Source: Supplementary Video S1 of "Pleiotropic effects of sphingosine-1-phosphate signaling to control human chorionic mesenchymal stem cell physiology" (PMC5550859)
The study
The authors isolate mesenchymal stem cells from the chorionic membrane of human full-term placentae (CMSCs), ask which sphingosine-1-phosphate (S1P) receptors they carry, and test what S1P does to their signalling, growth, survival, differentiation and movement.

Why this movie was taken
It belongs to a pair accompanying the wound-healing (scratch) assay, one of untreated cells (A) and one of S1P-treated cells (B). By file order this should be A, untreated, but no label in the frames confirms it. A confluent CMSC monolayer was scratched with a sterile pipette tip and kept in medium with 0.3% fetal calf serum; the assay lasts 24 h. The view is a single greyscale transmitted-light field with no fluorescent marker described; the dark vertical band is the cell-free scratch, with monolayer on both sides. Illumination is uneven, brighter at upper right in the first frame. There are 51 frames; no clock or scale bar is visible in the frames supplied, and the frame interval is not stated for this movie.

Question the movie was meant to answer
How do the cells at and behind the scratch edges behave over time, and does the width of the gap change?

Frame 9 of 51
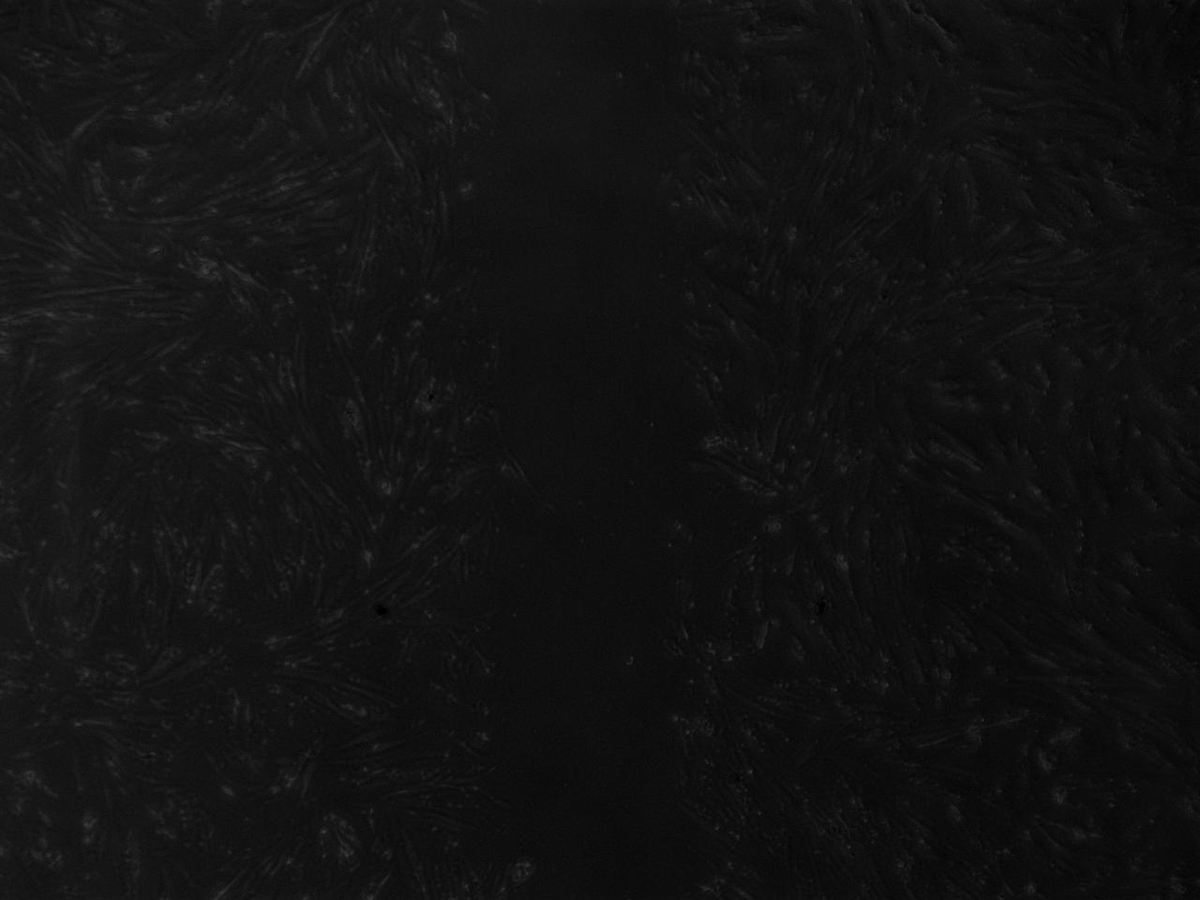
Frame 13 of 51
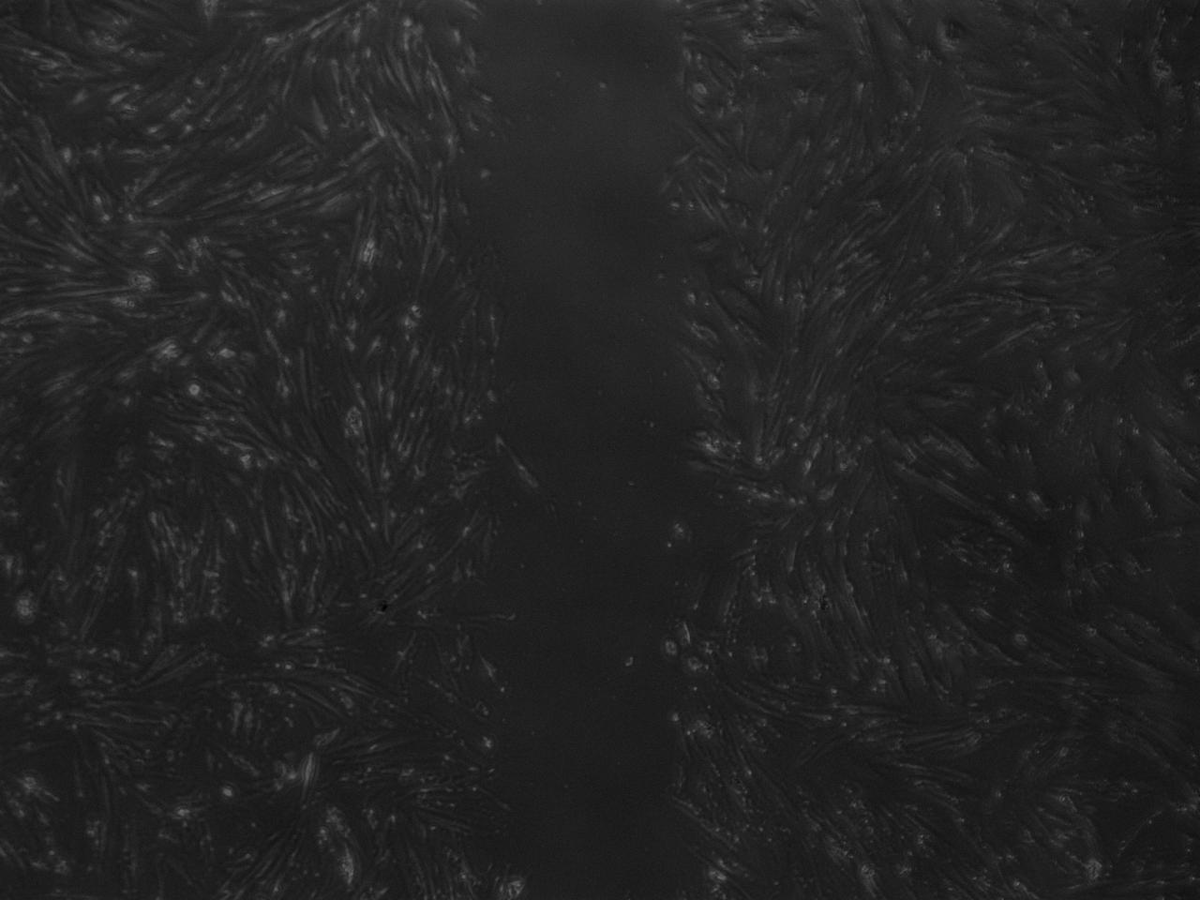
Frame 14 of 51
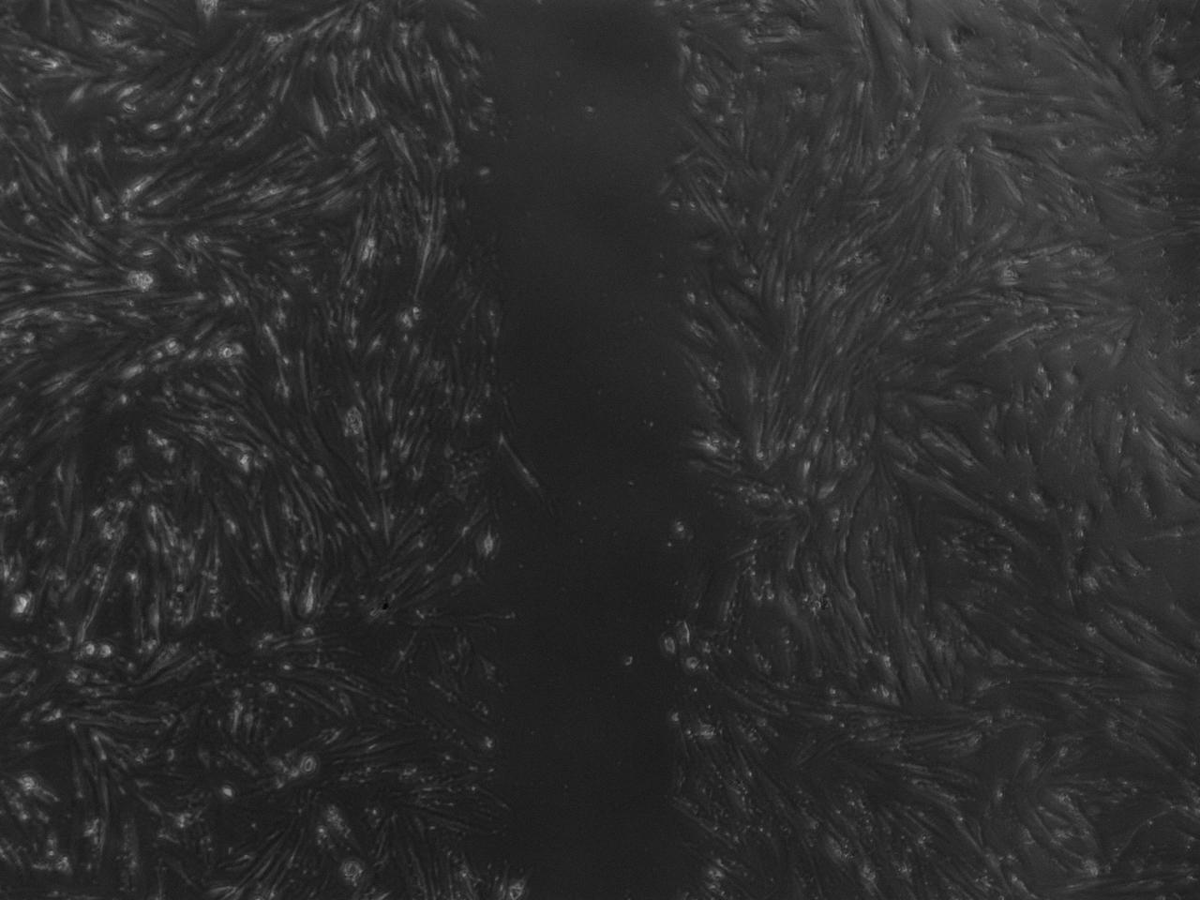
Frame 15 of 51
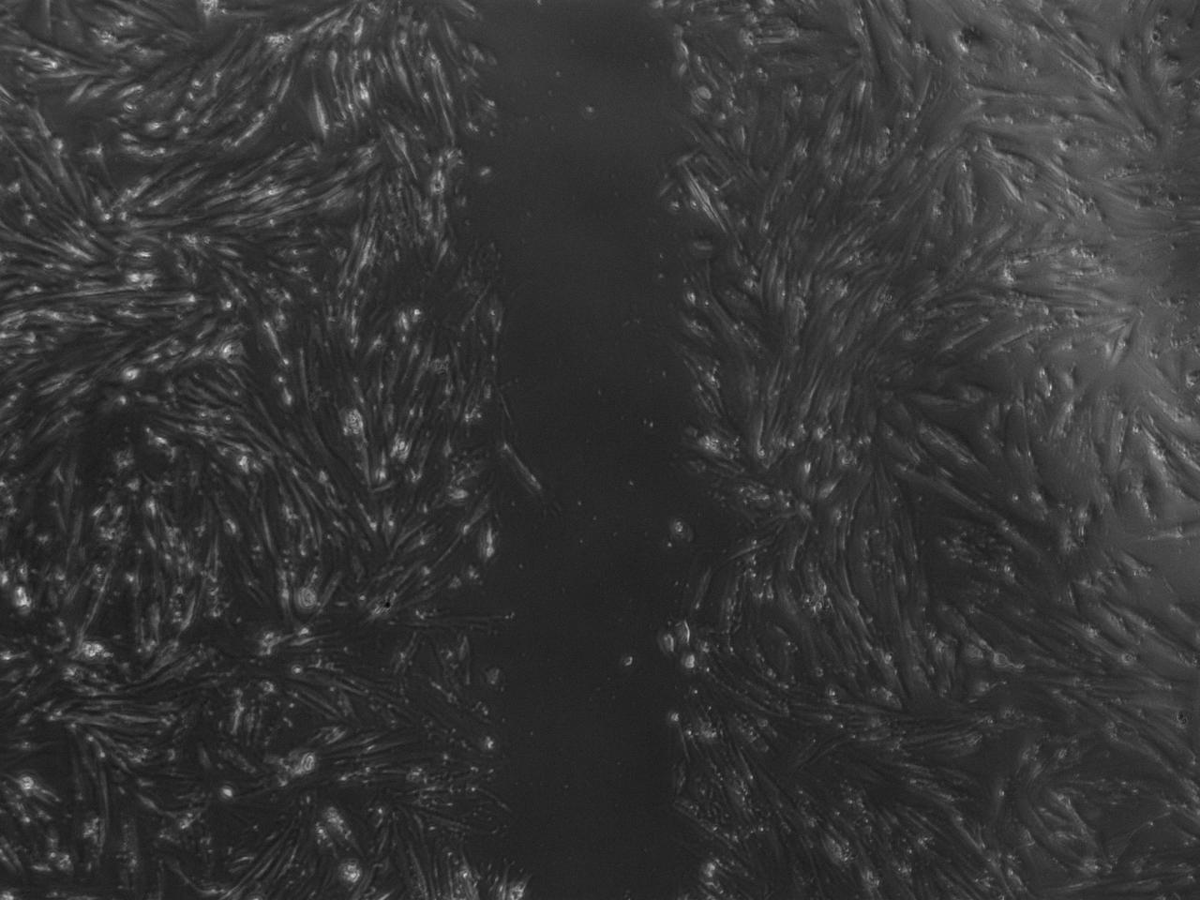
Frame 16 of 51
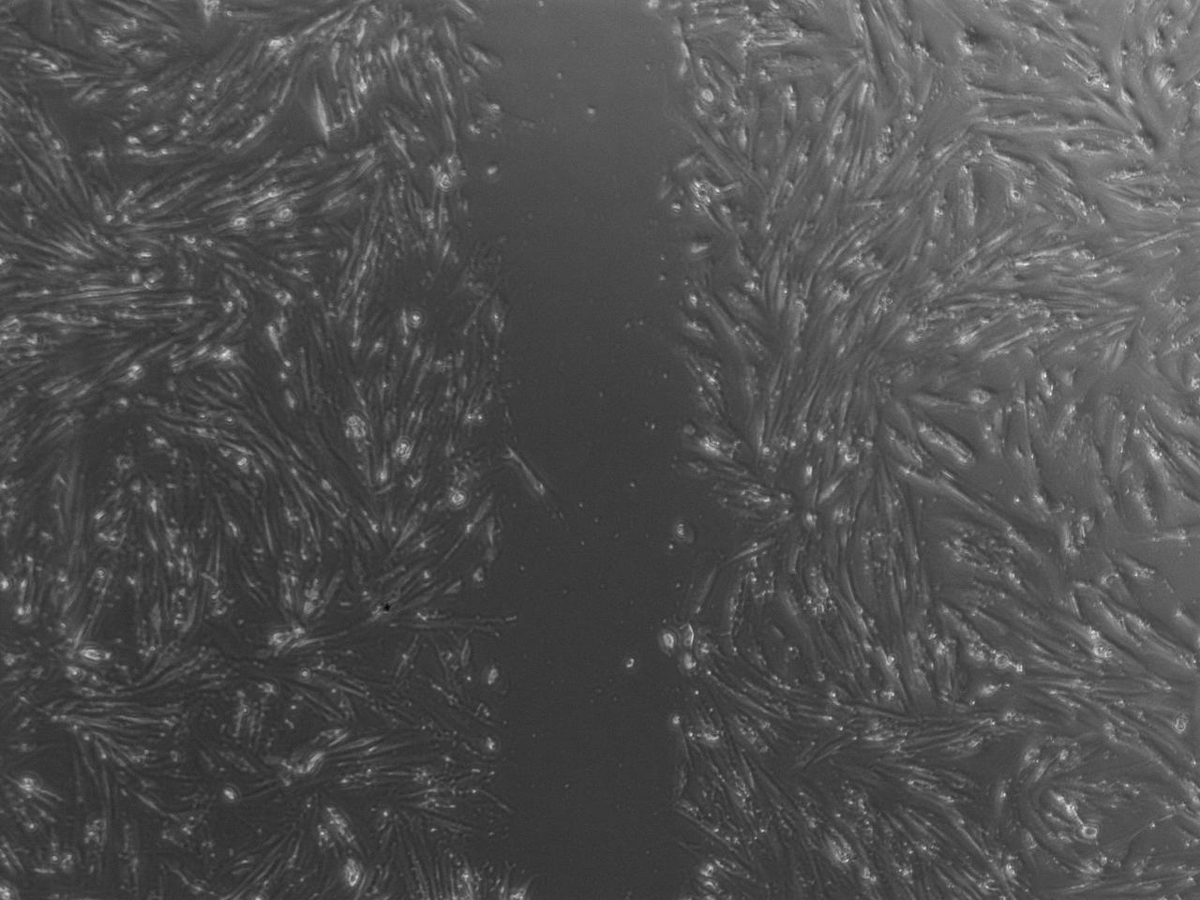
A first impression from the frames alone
Pioneer cell carries its body into the gap while still tethered, then recoils abruptly along its own track. Seen: a process enters the gap by frame 9, and the body follows slowly until about frame 21 with a thread still running back to the margin. At frame 26 the stretched spindle has become a compact sphere on the old track, and by frame 28 a similar body sits at the margin. Established: mesenchymal migration needs front adhesion strong enough to outlast rear tension, then rear release. Inference: closure here may be limited by failed rear release or weak front anchorage, not by failure to protrude. Slow loading followed by sudden failure resembles elastic recoil. Mitotic rounding with tethered fibres, or injury, could look similar.

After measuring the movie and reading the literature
Lone pioneer rounds up, retreats, probably divides
One stem cell that had crawled alone into a scratch suddenly became a ball and reappeared at the wound edge, in line with a thin thread; two cells were then seen there, so the "recoil" is more likely a cell rounding up to divide than a failed grip, though no DNA marker proves it.

No DNA marker, adhesion label or force measurement exists here, and frames are roughly half an hour apart, so cause is untested and the cell's identity across one frame is inferred. All counts concern one pioneer.

A lone cell at the left margin sends a process into the gap by frame 9; its body reaches its furthest point, about 66 px out, at frame 21. It stays joined to the margin by a thick tail and a thin thread. Over frames 22-25 its front shortens and the body slips back 20 px. In frame 25 the tail parts from the body. In frame 26 the 117-px spindle is a sphere near the spindle's middle with fibres on both sides. In frame 27 that sphere is gone and one like it lies at the margin 62 px away, in the thread's direction. The field moved under 1 px. The observation holds, with the landing site moved upward; the body lower down is the severed tail.

Afterwards two bodies are counted from frame 31 and are 40 px apart by 35, each spread and motile. A nearby edge cell, put through the same test, rounds for two frames and then gives a pair. A neighbour's process tip already lay at the landing site, but it was 75 px2 against 188 for the upper later body, and its process stayed visible. This favours division, the outcome the first reader said would refute recoil.

Three results count against it. None of 4 other rounding cells moved more than 3.6 px while round, against 62 px here, so division alone does not explain the return. Frames 29-30 show one main peak. The frame-27 object is larger than the control sphere. I therefore hold division at about 70% and recoil of a non-dividing cell at 17%. A surviving thread pulling a weakly attached round body would reconcile the facts, but that is inference.

The general claim that closure is limited by rear release or anchorage is not supported: it rests on one cell, and 0 of 1 other movie shows such a return. The first movie is probably the S1P-treated one, since Figure 8's untreated field looks like the second; a match to the treated panel failed.

The paper reports wound area and speed, not this event; Figure S4 was unavailable. Adhesion loss and retraction fibres at mitosis are known, nearest PMC9106588. What remains is one cell that lost its ground as it rounded. Imaging every few minutes with a DNA dye would decide.

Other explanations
Interphase anchorage failure with elastic recoil, about 17%. For: abrupt motion along the thread, prior stall, 0 of 4 other rounding cells travelled; non-dividing cells round and leave fibres after partial de-adhesion (PMC10165398). Against: sphere formed mid-spindle, not at the rear; two bodies follow. It needs the upper body to be the neighbour's process swelling 2.5-fold.
Different cell: pioneer floated off between frames and the frame-27 sphere is another cell, about 8%. For: half-hour gap; bright tip already at that spot. Against: thread points to the landing site. If true there was no recoil.
Death or injury, about 4%. Against: both bodies spread and move afterwards.
Stage shift, splice or focus, under 1%: the same measurement detected the second movie's real jumps at frames 13, 19 and 46 and found none here.

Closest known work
Nearest: PMC9106588 (opened): at mitotic entry adhesions disassemble, margins retract, retraction fibres stay, the cell rounds. Same sequence; HeLa, not a wound pioneer. Left as new: only that a gap-spanning pioneer lost its gained ground while rounding, in one cell.
PMC7614879 (opened): contractility severs retraction fibres in mitosis and alters division orientation and respreading; Ras-driven, no return to a wound margin in the passages read.
PMC10165398 (opened): interphase rounding on de-adhesion resembles mitotic rounding; supports the rival.
PMC4910015 (opened): edge retraction at rounding sets division axis; different question.
PMC6414652 (opened): adhesion failure and matrix recoil throw cells FORWARD in soft fibres; opposite direction.
PMC6447157 (opened): time-lapse of dividing marrow stromal cells; passages read do not describe this.
PMC4888913 (abstract only): S1P receptor 2 in stem-cell migration; context.

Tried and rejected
Went against my reading: 0 of 4 other rounding cells were carried while round; only one main peak in frames 29-30; frame-28 lobe coincides with the neighbour's tip; frame-27 object larger than the control sphere. The control pair also merges to one peak in frames 34-36, so the peak test under-counts touching cells.
Limits: the round-cell detector missed known spheres at its strict threshold and, relaxed, returned many lasting bright bodies, so no division rate is given and candidates were chosen by eye. One of the five extra candidates, at (501,746) in the second movie, was round for a single frame (floating is my guess); another, main frame 43, did not round; neither is in the 4. Control displacements outside the two round frames jump to neighbours and are not used. The texture gap width underestimates the dusty second movie; not used there. The small body at (515,472) as the retreated pioneer was rejected: it is already beside the sphere in frame 26.

